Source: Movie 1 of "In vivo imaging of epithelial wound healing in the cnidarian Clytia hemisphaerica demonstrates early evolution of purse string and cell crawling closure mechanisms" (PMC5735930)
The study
The authors wound the exumbrella (upper bell surface) of live 2–3 week old medusae, by handling or by gentle abrasion with a drawn glass pipette, relax the animals in tricaine under a cover slip, and film what follows. The exumbrella is covered by a single layer of transparent, flat, roughly hexagonal epithelial cells about 50 µm across, lying on a basement membrane over the mesoglea (jelly).

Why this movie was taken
It is one of two representative examples in the basic description of wounds in this tissue (the wound of Fig. 2a–c). No drug treatment is mentioned for it. Single panel, standard DIC optics, greyscale, no fluorescent marker; cell outlines and nuclei can be seen by DIC. Filming starts at an arbitrary time after wounding. One frame every 16 s, for 20 min. Scale bar 50 µm.

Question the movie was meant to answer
What happens to a gap in the epithelium of a living medusa, how do the cells in and around it behave, and over what time?

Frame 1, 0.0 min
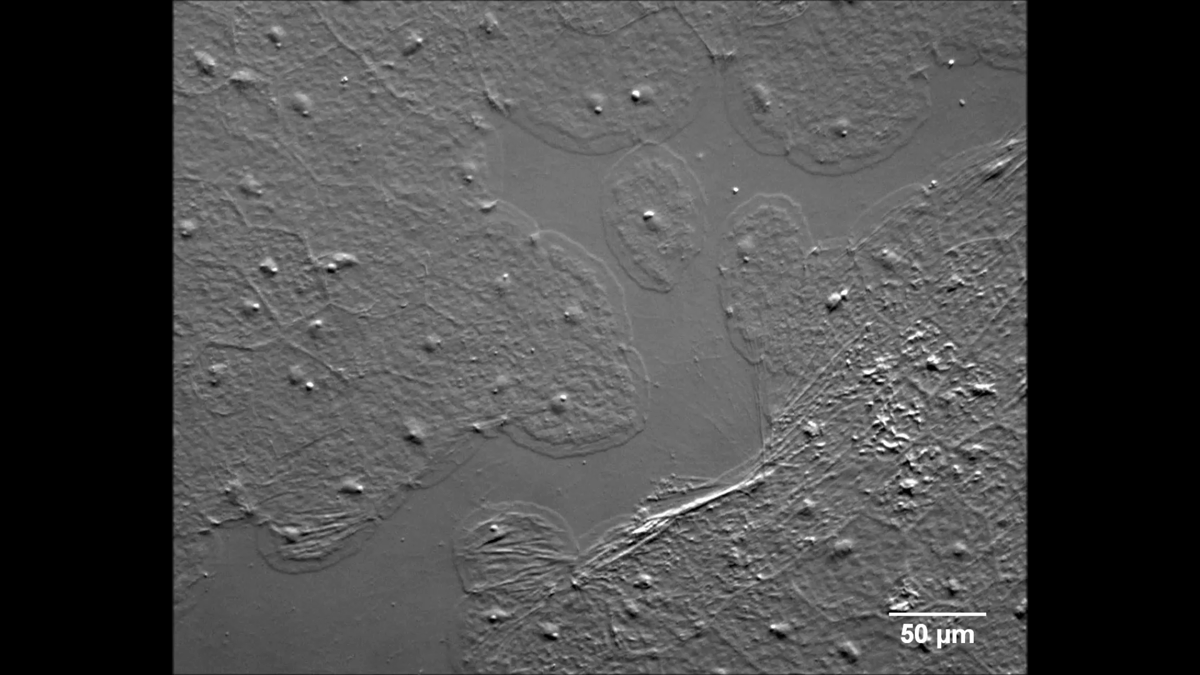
The exumbrella epithelium is a one-cell-thick sheet of very flat cells that seals the bell surface. Joined edge to edge, the cells sit on a basement membrane over the transparent, largely acellular mesoglea. Intact regions still show this arrangement, with faint polygonal junction lines and about one raised nucleus per cell. Scratching or pressing the bell in this species rips the tensed sheet, and its edges retract with little cell death (PMC13329811). The experiment asks how the cells then close the gap, by crawling, by contracting a cable at the margin, or both, and how fast.

The wound is open but its margin already looks active. The smooth, branching gap is probably exposed basement membrane, and many marginal cells bulge into it with thin, clear, organelle-poor rims several micrometres wide. These look like lamellipodia, the actin-driven sheets that cells use to crawl. One cell, cut off from its neighbours on most sides, has such a rim around most of its perimeter, so spreading probably does not need an intact sheet. Its tip already meets or overlaps the front of the cell above along a short line. Other stretches of edge are concave, and along the lower margin the tissue is drawn into dense, aligned strands, suggesting tension, though whether these are contractile bundles or folds DIC cannot say. The coarse, refractile patch behind them may be damaged or crumpled tissue. A single frame cannot show movement, so advance remains to be tested.

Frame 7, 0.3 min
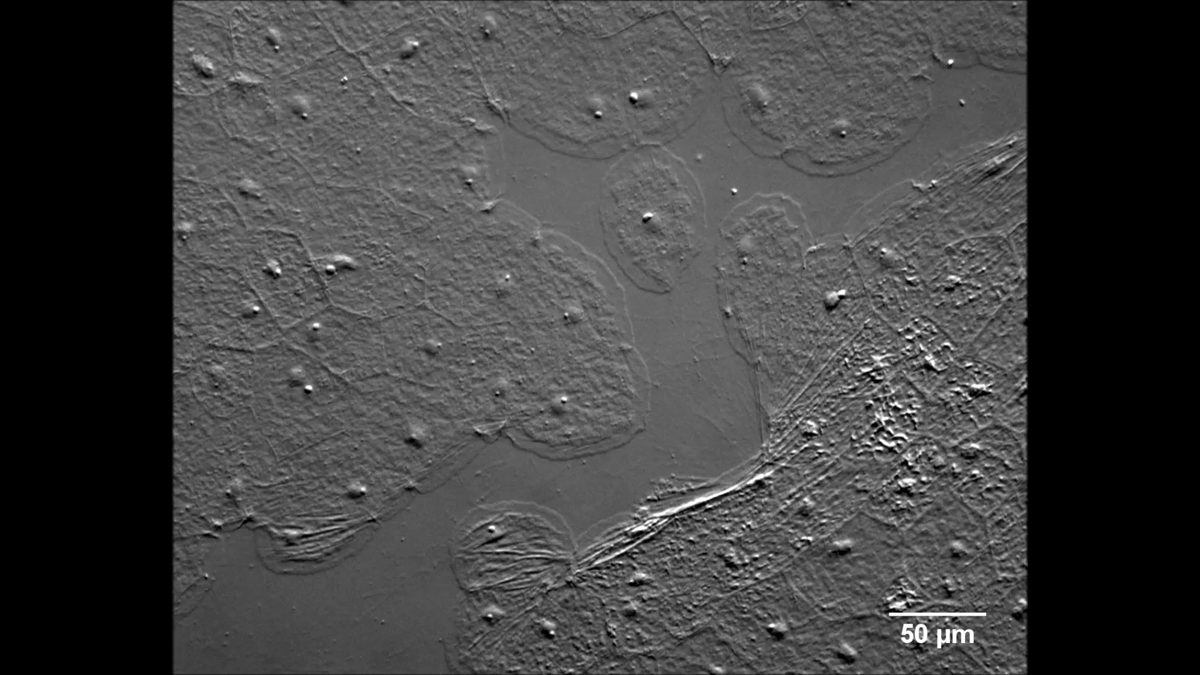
The epithelium is already moving into the gap as a sheet, though the wound keeps its branching shape after only 16 s. The front of the cells above has advanced about 1.5 µm, and their nuclei have moved about as far. Nuclei in the left sheet have moved about 1 µm toward the gap, and those below it about 1.5 µm from the opposite side. The exposed surface itself has moved half a micrometre or less. So the lamellipodia are not simply stretching ahead of stationary cell bodies, and both sides are probably migrating together. One such step is close to the limit of measurement and could include a twitch of the animal, so it needs later frames.

The isolated cell and the cell above remain in contact, now along a slightly brighter, kinked line. The aligned strands along the lower margin have not shortened, so nothing yet points to rapid cable contraction, though a bundle under steady tension would look the same. Cell junctions look crisper because focus has shifted, not because new contacts formed. They can now be traced around and partly through the coarse patch, so the epithelium there is probably still continuous, even if stressed or damaged.

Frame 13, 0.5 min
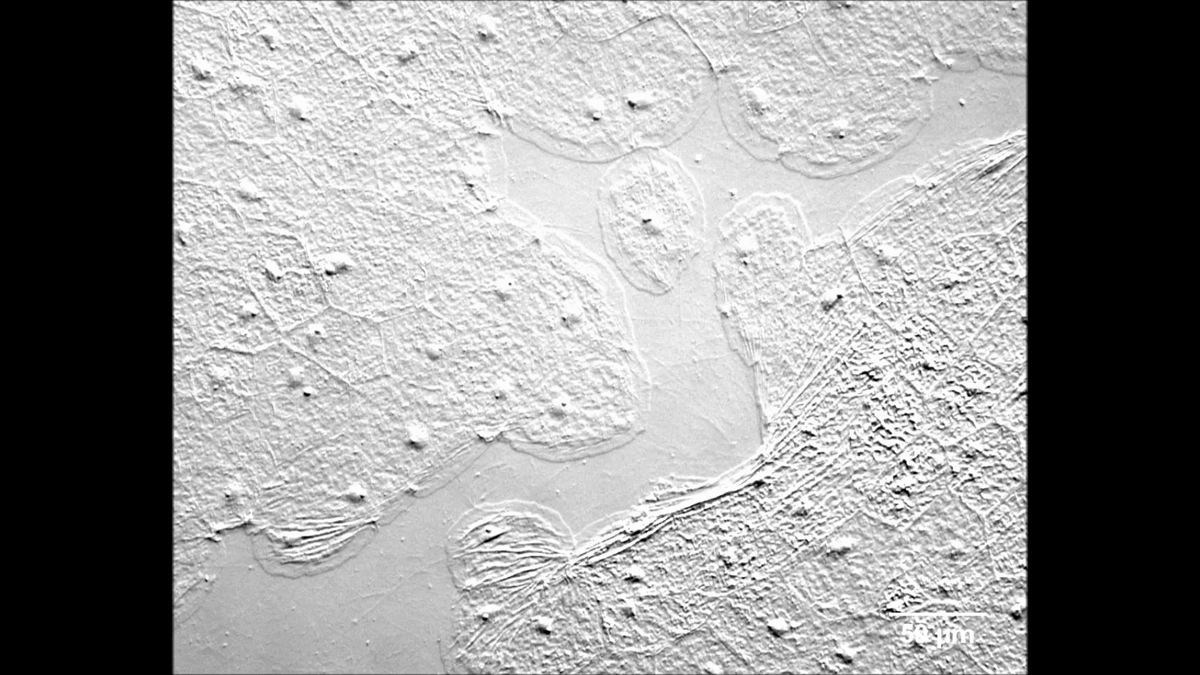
Cells around the wound keep crawling inward, and their bodies travel with their fronts. The clear rim along the strand-bordered margin beyond the right-hand lobe lies about 2-3 µm further into the gap, and the outer side of the creased lower lobe has advanced by a similar amount. Nuclei above the gap, to its left and below it each moved about 1-2 µm more toward it, in the same directions as before, while the exposed surface barely moved. The rims stay about the same width, so protrusion and cell-body movement are roughly matched. That repeated, opposed motion fits sheet migration better than a twitch.

The strands behind the advancing rim show no shortening. A margin that looks tensioned can therefore still send out a lamellipodium, and no cable contraction is evident here. The contact between the isolated cell and the cell above has become a more distinct kinked seam, with a first fine line running from it into the isolated cell. The coarser texture throughout the tissue comes with a change in illumination and should not be read as damage spreading.

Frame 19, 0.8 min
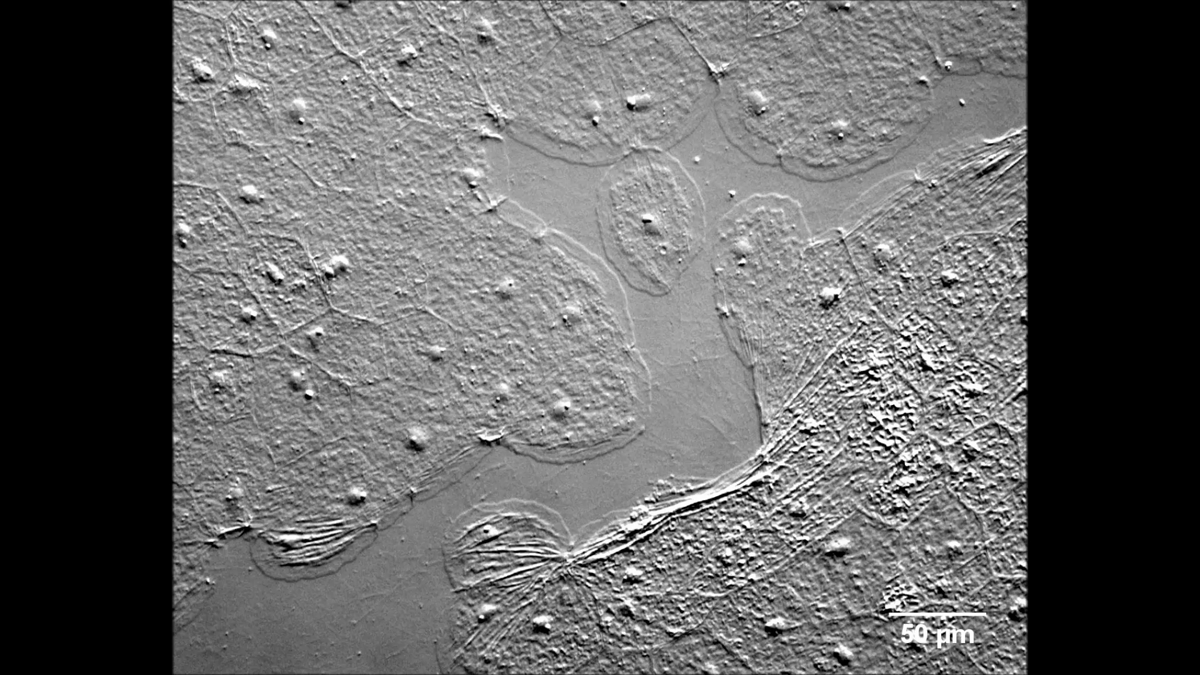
The seam between the isolated cell and the cell above is beginning to look loaded. Their rims have met since filming began; the contact line is now brighter and kinked, and a few fine strands run from it into the isolated cell. DIC cannot show whether the cells have formed a junction or merely overlap, but strands leading from the contact suggest that it can bear some pull.

The sheets on either side keep converging. Since filming began, nuclei above the gap have travelled about 4-7 µm toward it, many in the left sheet about 2-5 µm, and those below about 2-7 µm the other way, while the exposed surface shifted only about 1 µm. The isolated cell's nucleus moved less than 2 µm. This is collective movement of cells several rows deep, not only protrusion at the edge. The lower margin's strands show no shortening, so there is still no sign of a contracting cable.

With the illumination restored, most of the sheet looks fine-grained again, but the coarse patch persists. In places its texture stops abruptly at cell junctions, beside smoother neighbours. That suggests a state of individual cells, perhaps slackened or wrinkled surfaces or local damage, rather than debris lying over them.

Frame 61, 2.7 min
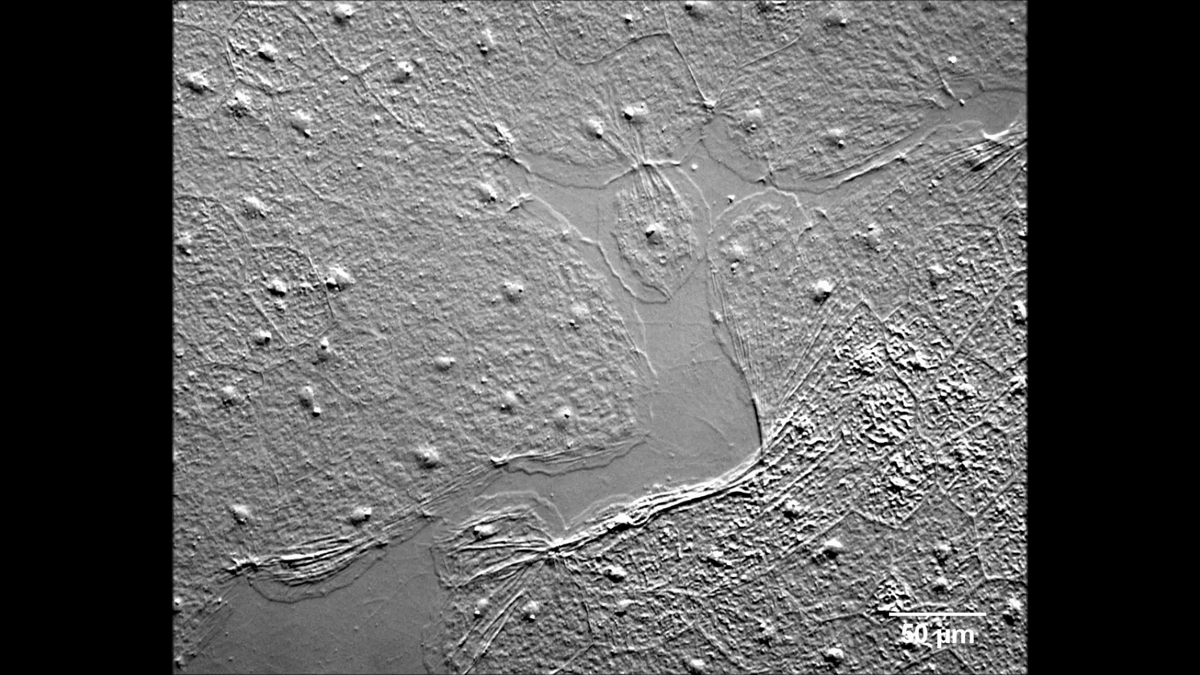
The epithelium has gone from reaching into the gap to joining and pulling across it. The isolated cell and the cell above now share a broad, taut seam, with strands fanning into both cell bodies. These grew from the few fine lines seen earlier, though sharper focus exaggerates them in this frame. So the contact probably became an adhesion that carries tension, perhaps through actomyosin linked across new junctions. The isolated cell's rim also met or overlapped the left sheet and the right-hand lobe at about 1.3-1.9 min. At the upper right, opposing margins met at about 2.1 min, leaving a pocket of exposed surface, and the lower channel is pinched where the left sheet nears the creased lobe.

About half of the smooth area seen at the start has gone. The front of the cells above advanced steadily at roughly 6 µm per minute. Nuclei above and to the left moved about 4-12 µm toward the gap, and those to the right and below moved several micrometres the opposite way, over an exposed surface that hardly moved. So closure so far is mainly collective migration. The left sheet made one quicker step of about 2.5 µm in the last 16 s, which may be a twitch. The long strands along the lower margin have not shortened, so cable contraction remains unsupported.

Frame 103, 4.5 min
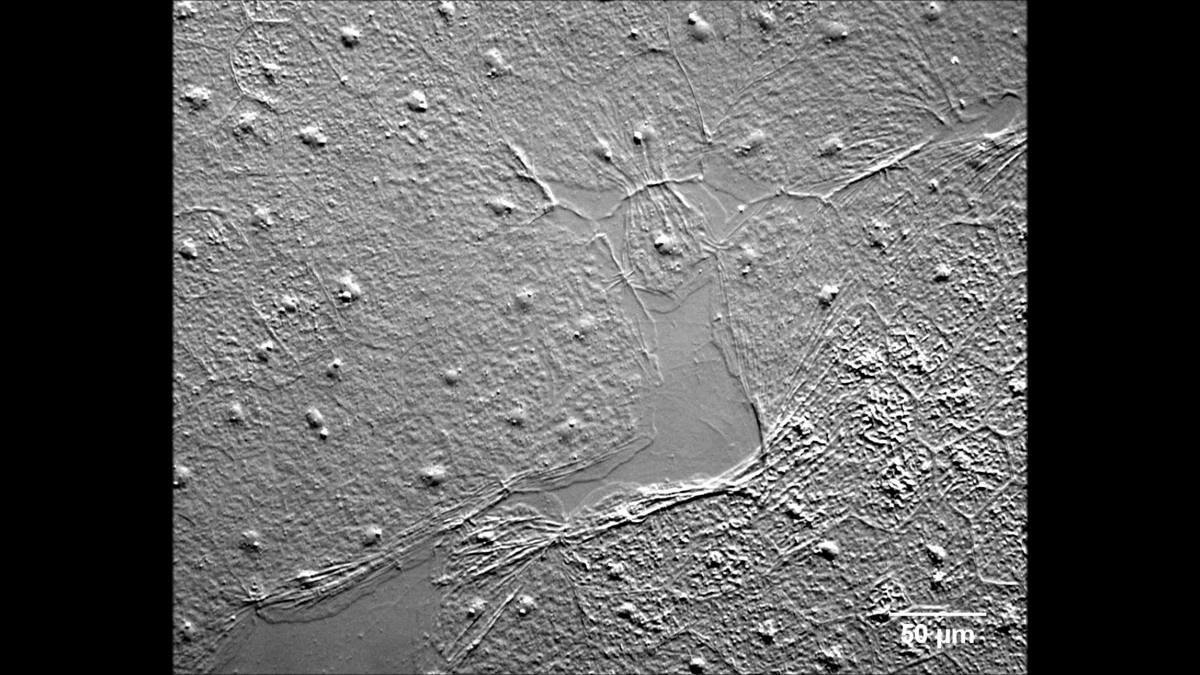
The epithelium is closing by joining margins and then pulling across the joints. The left sheet bridged to the creased lobe at about 3.5 min, cutting the wound into separate openings, and strands now run along and across a taut seam where a clear channel had been. The isolated cell is knitted in on both sides: a pucker with short radiating folds marks its contact with the left sheet, a similar one its contact with the right-hand lobe, and its lower edge has become part of the remaining gap's margin. The upper-right arm has largely zipped into a straight, ridged seam, though small pockets probably remain exposed.

Whole cells continue to follow. Nuclei in the left and upper tissue travelled about 5-12 µm toward the gap, at about 1-2 µm per frame without speeding up at the end, while the exposed surface stayed put. Steady motion of that kind is collective migration, perhaps now helped by pull through the new seams. The folds themselves suggest local contraction: in this species tissue contracts after opposing fronts meet, and fails to do so when myosin is inhibited (PMC13329811). The coarse tissue hardly moves, and the right-hand strands have not shortened, so the pull looks local to seams rather than a general cable.

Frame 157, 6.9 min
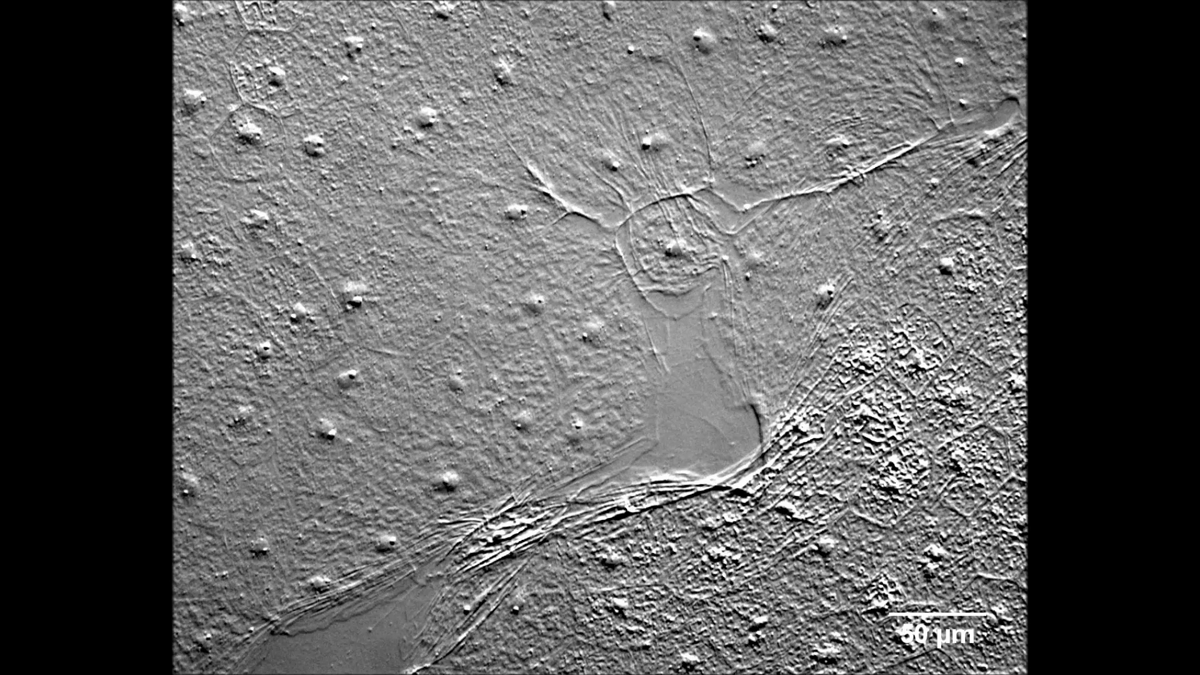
Neighbouring margins are zipping together from their first contacts, and the sheet is being drawn in behind them. The left sheet and the creased lobe now share a broad bridge. The strip of exposed surface beside it has shortened toward the main gap, the lower-left opening has narrowed, and the pocket beside the isolated cell at the upper right has shrunk to a sliver. Strands that had converged on the lobe's inner corner now run nearly parallel across the bridge, merging with those along the lower margin. They may be actomyosin bundles or compressed membrane folds.

Many nuclei in the left sheet moved about 3-8 µm toward the bridge and gap, more slowly than before, and the tissue below shifted a few micrometres the opposite way. The movement came in small steps with brief pauses and one slight reversal, and most of the ground gained was kept, as migration or sustained pull would give and a passing twitch would not. The isolated cell is rounder, with fewer lengthwise strands, so its tension has probably redistributed as its sides joined. The main gap's right corner barely moved, so closure still works through local seams, not a uniformly tightening ring.

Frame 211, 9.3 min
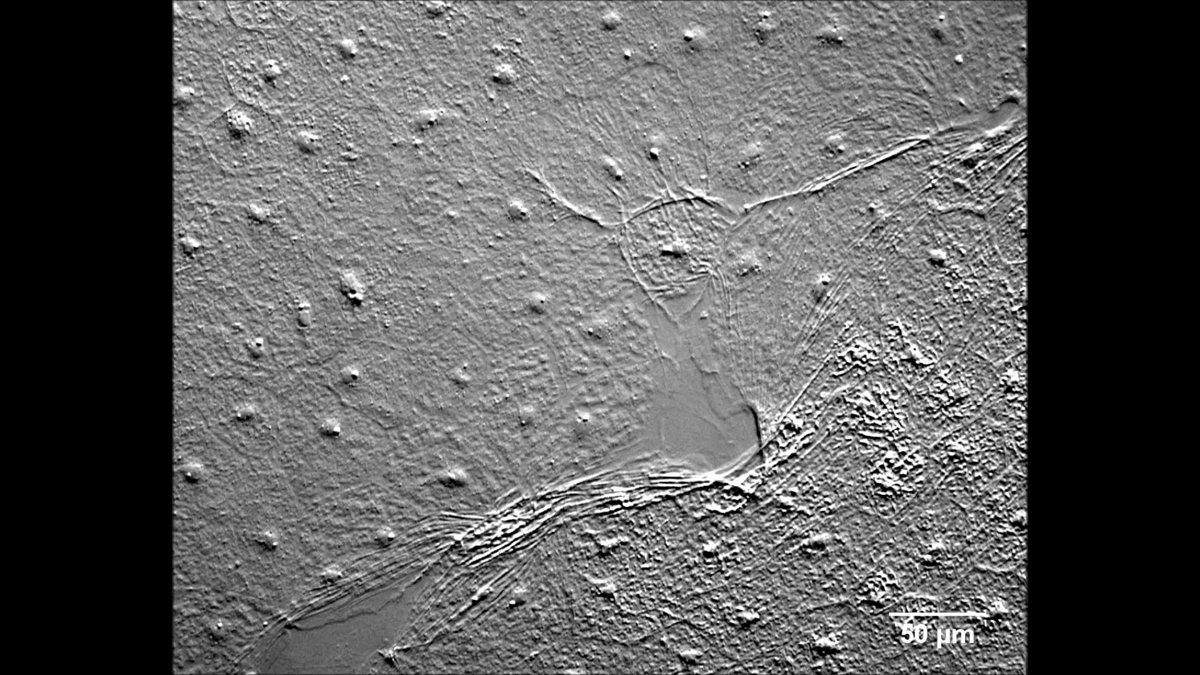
The epithelium is still closing, now mainly by extending the joins it has already made. The last strip of exposed surface running from the main gap along the bridge has been covered. The strand-bordered lower margin has moved roughly 5-8 µm into the gap, most near the bridge and hardly at all at the right corner, where the dark crease stays anchored. Several nuclei in the tissue below moved about 3-6 µm the same way, while many in the nearby left sheet shifted only a few micrometres and no longer toward the bridge. The lower side is therefore being drawn in, probably by tension across the bridge together with continued crawling.

Beneath the isolated cell, the upper end of the gap has pinched into a narrow point, and the lower-left opening has shrunk. The margins advanced gradually, but at about 8.5-8.8 min both the left sheet and the tissue below shifted some 2-4 µm together while the crease stayed put, probably a brief movement of the animal. That step supplies part of the nuclear motion. The strands faded and returned with focus, so that is not evidence of bundles dissolving and reforming. They still border the moving edge without clear shortening, which favours zipping over a purse-string, though DIC cannot measure their tension.

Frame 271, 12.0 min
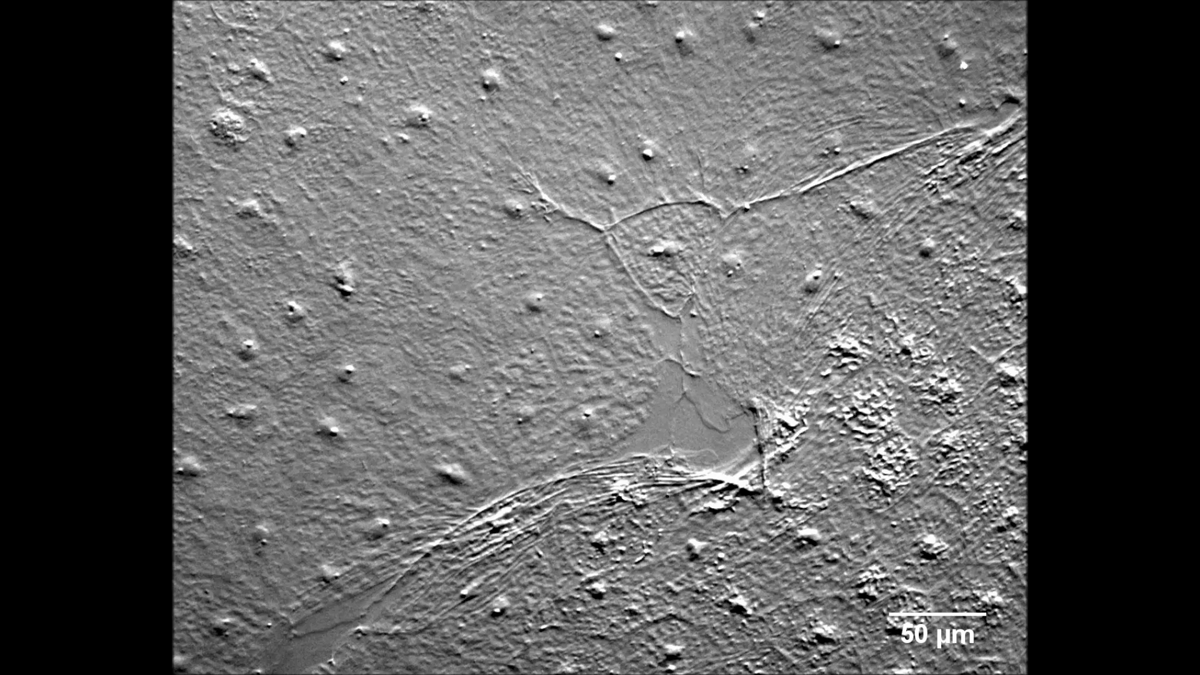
Cells on opposite sides of the main gap are crawling toward each other beneath the formerly isolated cell and have met there. Their thin clear fronts, which were separate at 9.3 min, came together by about 11 min along a fine line leading down from that cell's tip, and a short cross-ridge now marks the lower end of contact. Below it the fronts diverge around the surface that is probably still exposed, so the true opening is smaller than the smooth area suggests. DIC cannot distinguish a junction from overlap.

The isolated cell has tapered into this seam, probably because tension now runs along it. The free corner of tissue beside the lower-left opening has gradually advanced about 15 µm, narrowing it, and many nuclei below the bridge shifted about 4-7 µm in a similar direction. Most of the left sheet drifted about 3 µm the same way, so only part of that nuclear movement is closure. The bridge strands form a smoother arc, while those beyond the gap's right corner have faded, partly with focus. The coarse patches remain as discrete clusters, again suggesting a state of individual cells. Closure remains crawling followed by zipping, without clear ring constriction.

